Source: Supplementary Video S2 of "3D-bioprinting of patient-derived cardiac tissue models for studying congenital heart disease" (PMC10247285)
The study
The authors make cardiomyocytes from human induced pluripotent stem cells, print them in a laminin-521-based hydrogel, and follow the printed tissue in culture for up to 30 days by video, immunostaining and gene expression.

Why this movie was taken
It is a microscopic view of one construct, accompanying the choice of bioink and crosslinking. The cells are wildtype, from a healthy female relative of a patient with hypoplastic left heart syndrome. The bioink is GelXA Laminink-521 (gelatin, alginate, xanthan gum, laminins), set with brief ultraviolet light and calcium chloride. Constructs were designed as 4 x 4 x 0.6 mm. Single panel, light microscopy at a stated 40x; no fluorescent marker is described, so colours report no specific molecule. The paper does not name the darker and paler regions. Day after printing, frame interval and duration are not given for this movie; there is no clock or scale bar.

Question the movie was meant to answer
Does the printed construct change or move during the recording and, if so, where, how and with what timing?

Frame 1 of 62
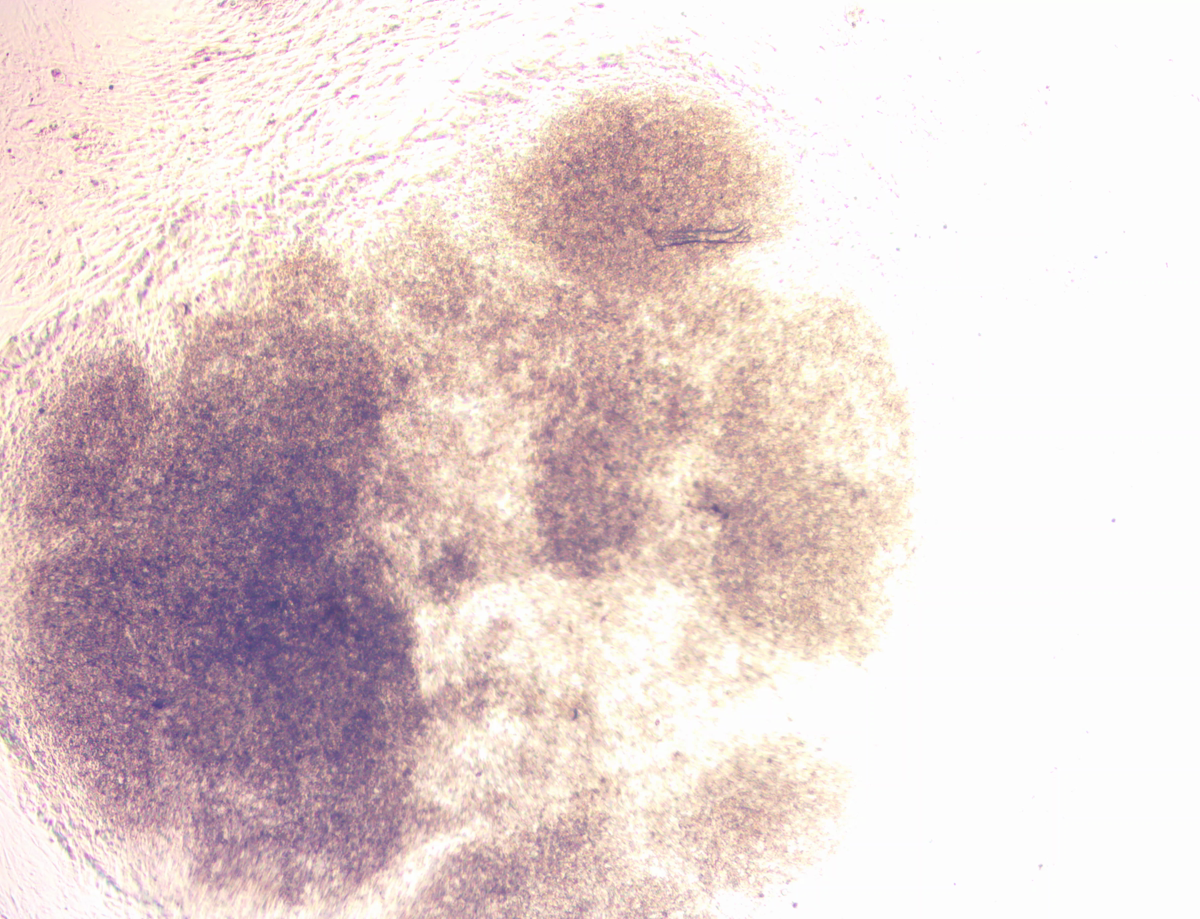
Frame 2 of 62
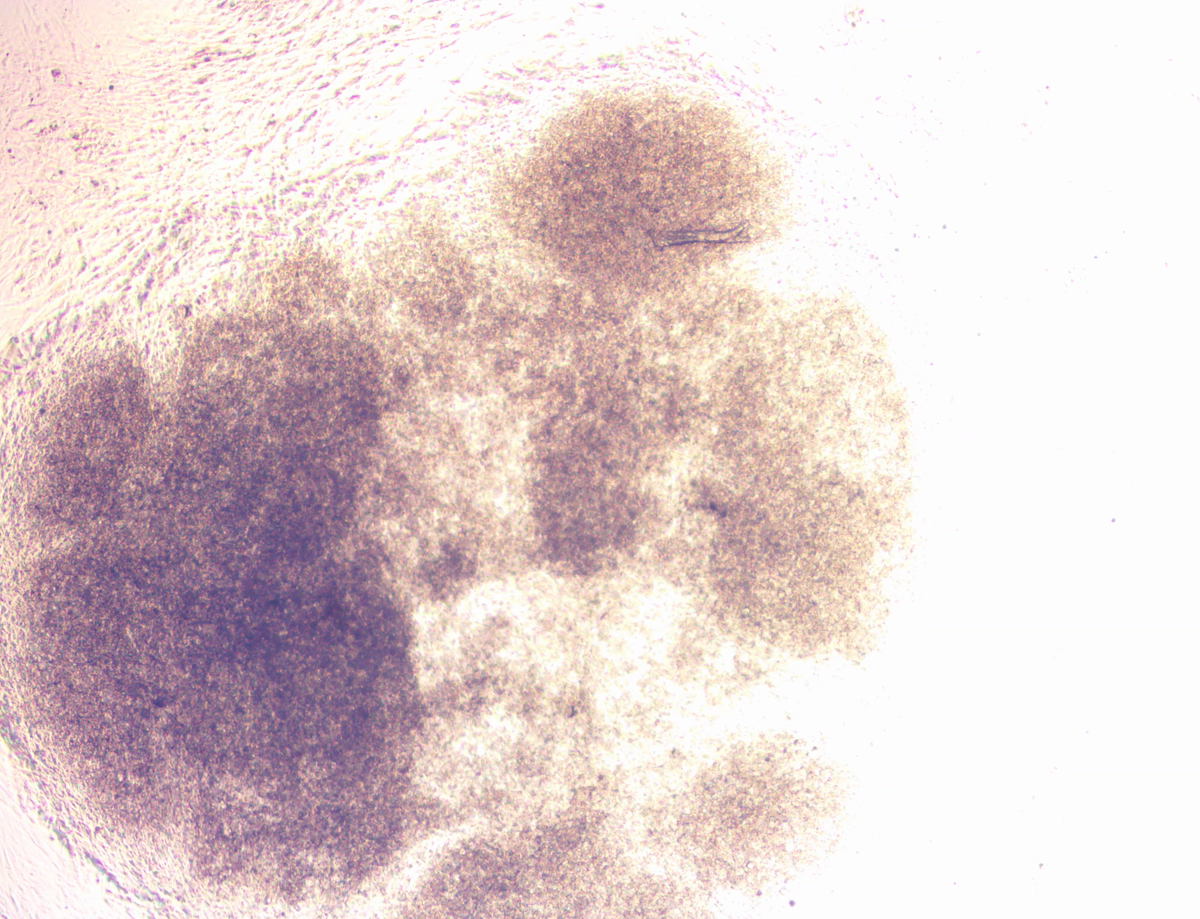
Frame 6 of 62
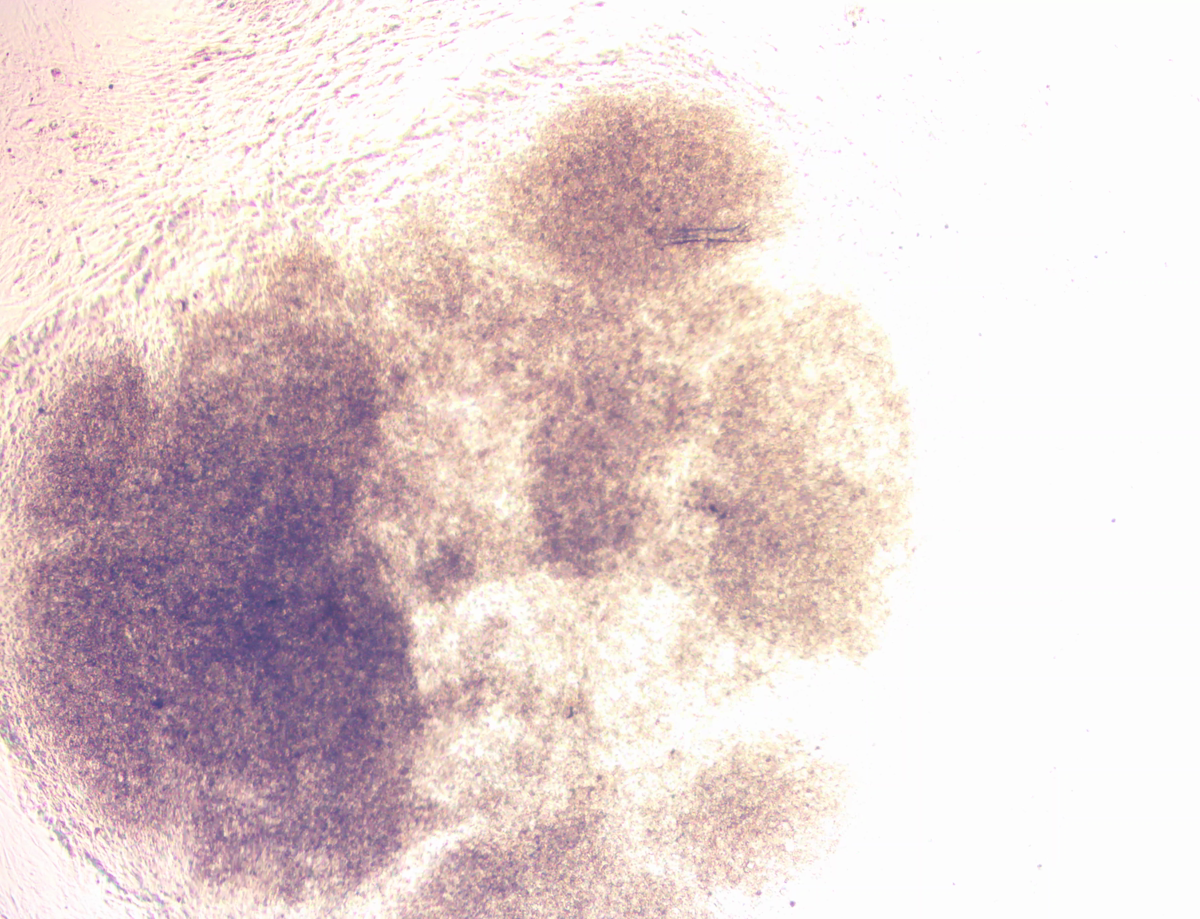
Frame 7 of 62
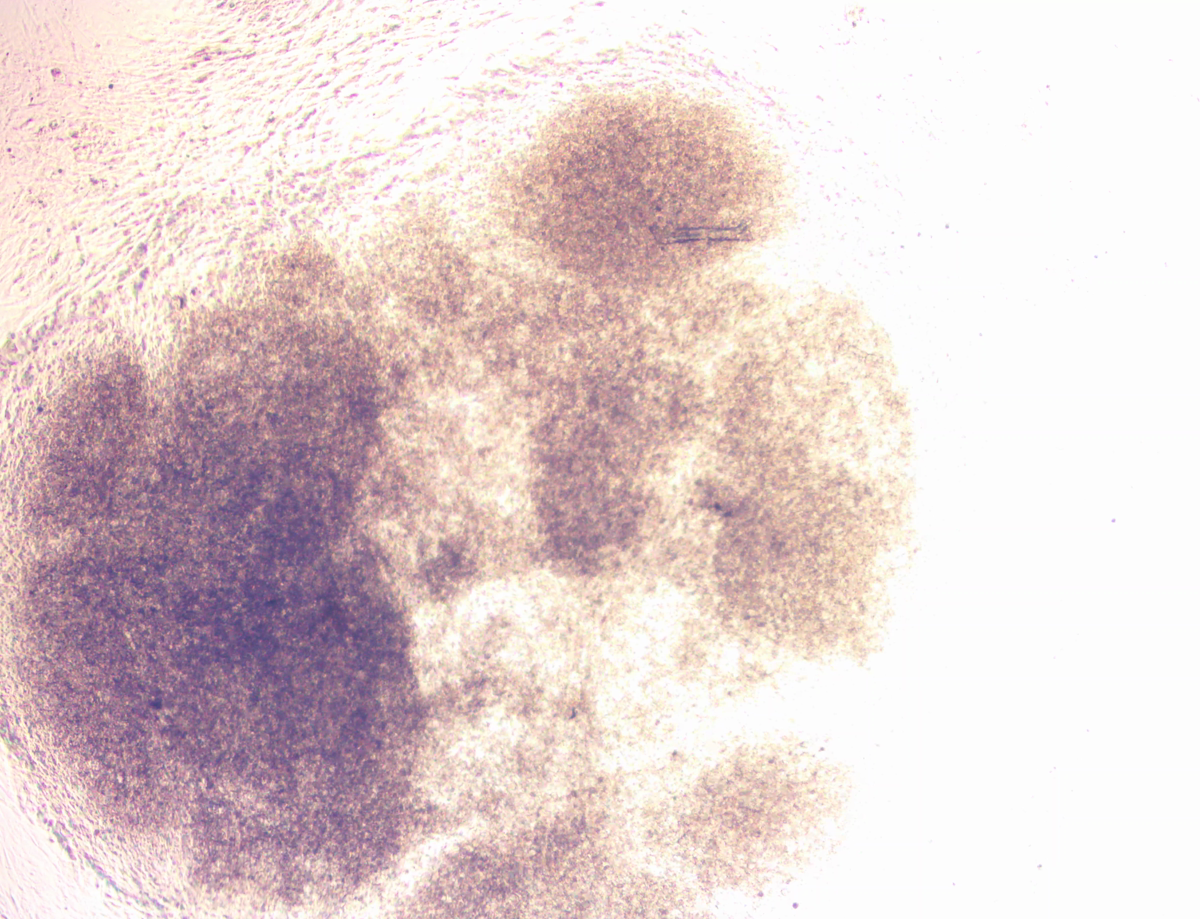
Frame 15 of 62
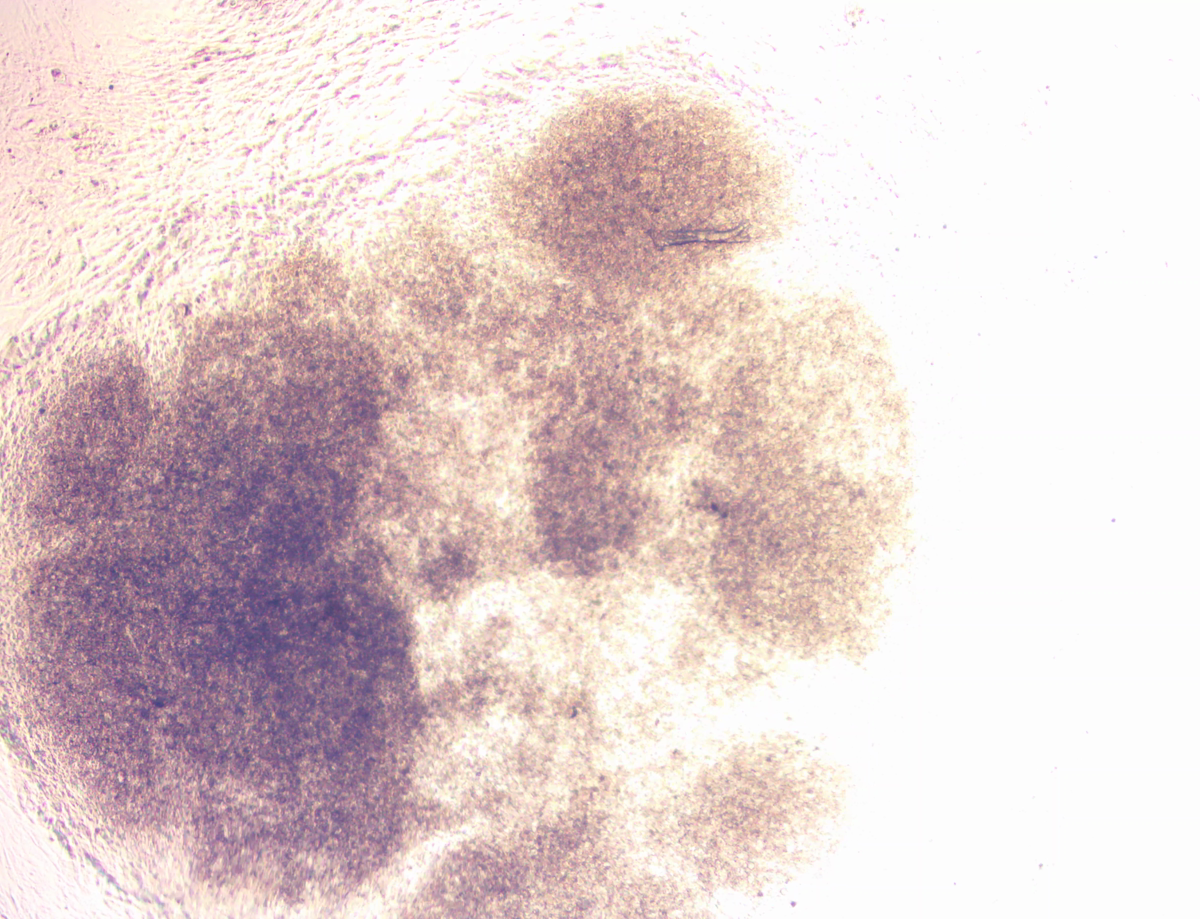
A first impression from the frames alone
The lower tissue joins the contraction at a different time from beat to beat, but not in a strict alternation. Seen: at 14-15 and 46-47 the lower dense lobe is well behind the shoulder. At 30-31 and 61-62 it arrives almost with it. Frames 46 and 61 catch the flank at a similar fraction of its stroke, yet the pale lower tissue is carried the wrong way in one and already moves inward in the other, so sampling phase alone is a weak explanation. The notes suggest alternation from four onsets. The partly recorded opening beat is a fifth data point: at 1-2 the lower dense lobe is still travelling after the shoulder has arrived. That looks like a late beat, where strict alternation predicts an early one. However, the free edge was also still moving, so frame 1 may simply be an earlier phase. Inference: conduction into the lower tissue may vary, for example at a weak bridge or with competing pacemaker sites, or the balance of mechanical pull may vary. Stable 2:1-like alternans is less supported than the summary implies.

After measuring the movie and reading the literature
Printed heart tissue moves differently between beats
In one film of a printed heart-muscle patch, the way movement spreads differs between beats (two of five beats carry the lower tissue in early), and in a second film one side moves seven times while the other moves five; the electrical cause was not tested.

The movement differs between beats, but why is untested: there is no voltage or calcium signal, and each rise gives about one informative frame.

Seen. I tracked the tissue against its rest position. At frames 46, 30 and 61 the shoulder has made the same part of its stroke (0.43-0.47). The pale lower tissue has moved 0.44 px down at 46, but 1.15 and 0.92 px up at 30 and 61; optical flow agrees within 0.1 px there. One frame later the lower dense lobe has reached 0.55 and 0.61 of its stroke at 15 and 47, against 0.90 and 0.83 at 31 and 62. Two of five beats are early and three late, in the order late, late, early, late, early. With each beat left out in turn, 10 of 10 frames lie nearer their own type. Frame 14 barely does, and frames 1 and 46 fit loosely because the paths are sparse. Relaxation fits one path within 0.43 px. The shoulder beats every 14.7-15.1 frames once repeated pictures are removed. Alternation is not supported; five beats cannot settle the pattern.

Meaning. The lower lobe's early arrival is largely passive. In both early beats the stalk and upper centre shorten while the pale part is stretched by 0.9 and 0.5%. One frame later the lower lobe is not consistently more shortened than in late beats. A reversed order, lower centre ahead of stalk, is clear in one late beat of three. Beat 2 goes against it, since the stalk leads at frame 14; frame 1 cannot decide. I therefore give a shifting or near-tied leading site about 45%, and a fixed site with variable delay into the centre about 35%.

In S1 the right lower part moves seven times while stalk and left lobe move five. At one extra movement the stalk is at rest (0.29 against 0.35); the other overlaps a stalk movement, and local strain did not give the same count. This is disunity of a related kind, not a repeat of the S2 pattern.

The paper calls constructs uniformly contractile and later coordinated. Its only contraction plot, Figure 5, averages maximum displacement and drops timing. The day of either video is not given, so early culture may explain both. Frequent switching of origin is known in murine cultures (PMC9541716), and unsynchronised centres in human iPSC cultures (PMC5583397). What remains new is a hydrogel-printed human example. High-speed calcium imaging over many beats would decide the cause.

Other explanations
1) Fixed leading site near the stalk with a variable delay into the centre/lower tissue (about 35%). For: the stalk is ahead at f14, f30 and f61, that is in 3 of the 4 beats caught early; in beat 4 an active lower centre could have stretched the stalk and lowered its apparent shortening; occasional functional block exists in printed patches (PMC5496874). Against: in beat 4 the stalk is less shortened than at f14 although the shoulder is further on, but the resampling intervals overlap. Not excluded; needs electrical maps.

2) Same activation order, varying local strength or pull (about 10%). For: lower movement is largely passive. Against: peak fields differ by only 0.22-0.47 px and relaxation fits one path to 0.43 px. Some relaxation pairs, not phase-matched, differ by up to 0.66 px in the upper part.

3) Sampling phase, blur, shutter, repeated frames or compression (about 5%). For: 14, 30, 46, 61 are blurred in the upper part (sharpness 9.7-9.8 v 11.5) and paths are sparsely sampled. Against: matched frames move in opposite directions; two estimators agree; 10 of 10 frames sort by type with their own beat left out.

4) Stable 2:1 alternans (about 2%). Against: beats 1 and 2 are both late. Beat 1 is only partly recorded; five beats cannot separate random from longer cycles.

Remaining about 3%: other.

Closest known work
Nearest in phenomenon: PMC9541716 (opened, passages): murine cultures on electrodes; 'the site of origin switched frequently', shown for two consecutive activations. Same: beat-to-beat change of pattern. Differs: mouse, 2D, electrical evidence.
Nearest in method and cells: PMC5583397 (opened, passages): human iPSC cardiomyocytes, label-free optical flow; separates active from passive movement; unsynchronised centres with changing frequencies become synchronous. Differs: 2D.
PMC4452796 (opened, passages): rat monolayers, about 2.8 activation sites per 30 s on PDMS v 1.3 on glass.
PMC5496874 (opened, passages): printed human iPSC patches, mostly uniform conduction, occasional functional block when paced.
What is left as new: a hydrogel-printed human construct, with beat-to-beat change in movement pattern and stretch-before-shortening of lower tissue in 2 of 5 beats. The phenomenon itself is not new.

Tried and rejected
Sampling phase alone: disfavoured by matched frames and leave-one-beat-out paths, with sparse paths as the limit. Frame blending: f14/30/46/61 fit poorly as a mix of neighbours in the upper part (R2 0.48-0.68), more like motion blur. Duplicate frames: found, removed for timing. 'Lower lobe contracts earlier': not supported by its strain. Strict alternation: not supported. My own first claim that the order is reversed between early and late beats in general: withdrawn; clear in beat 4 only, f14 against, f1 uninformative. S1 local strain: against a clean count, 6 peaks on the right and 5 elsewhere; the 7 v 5 rests on regional displacement and survives background correction. Left-lobe tiles nearest the centre also move at kept 65 (up to 0.91 of their maximum), so the boundary is not sharp. PC3 of S1 was a tracking jump. One script failed and was rerun.

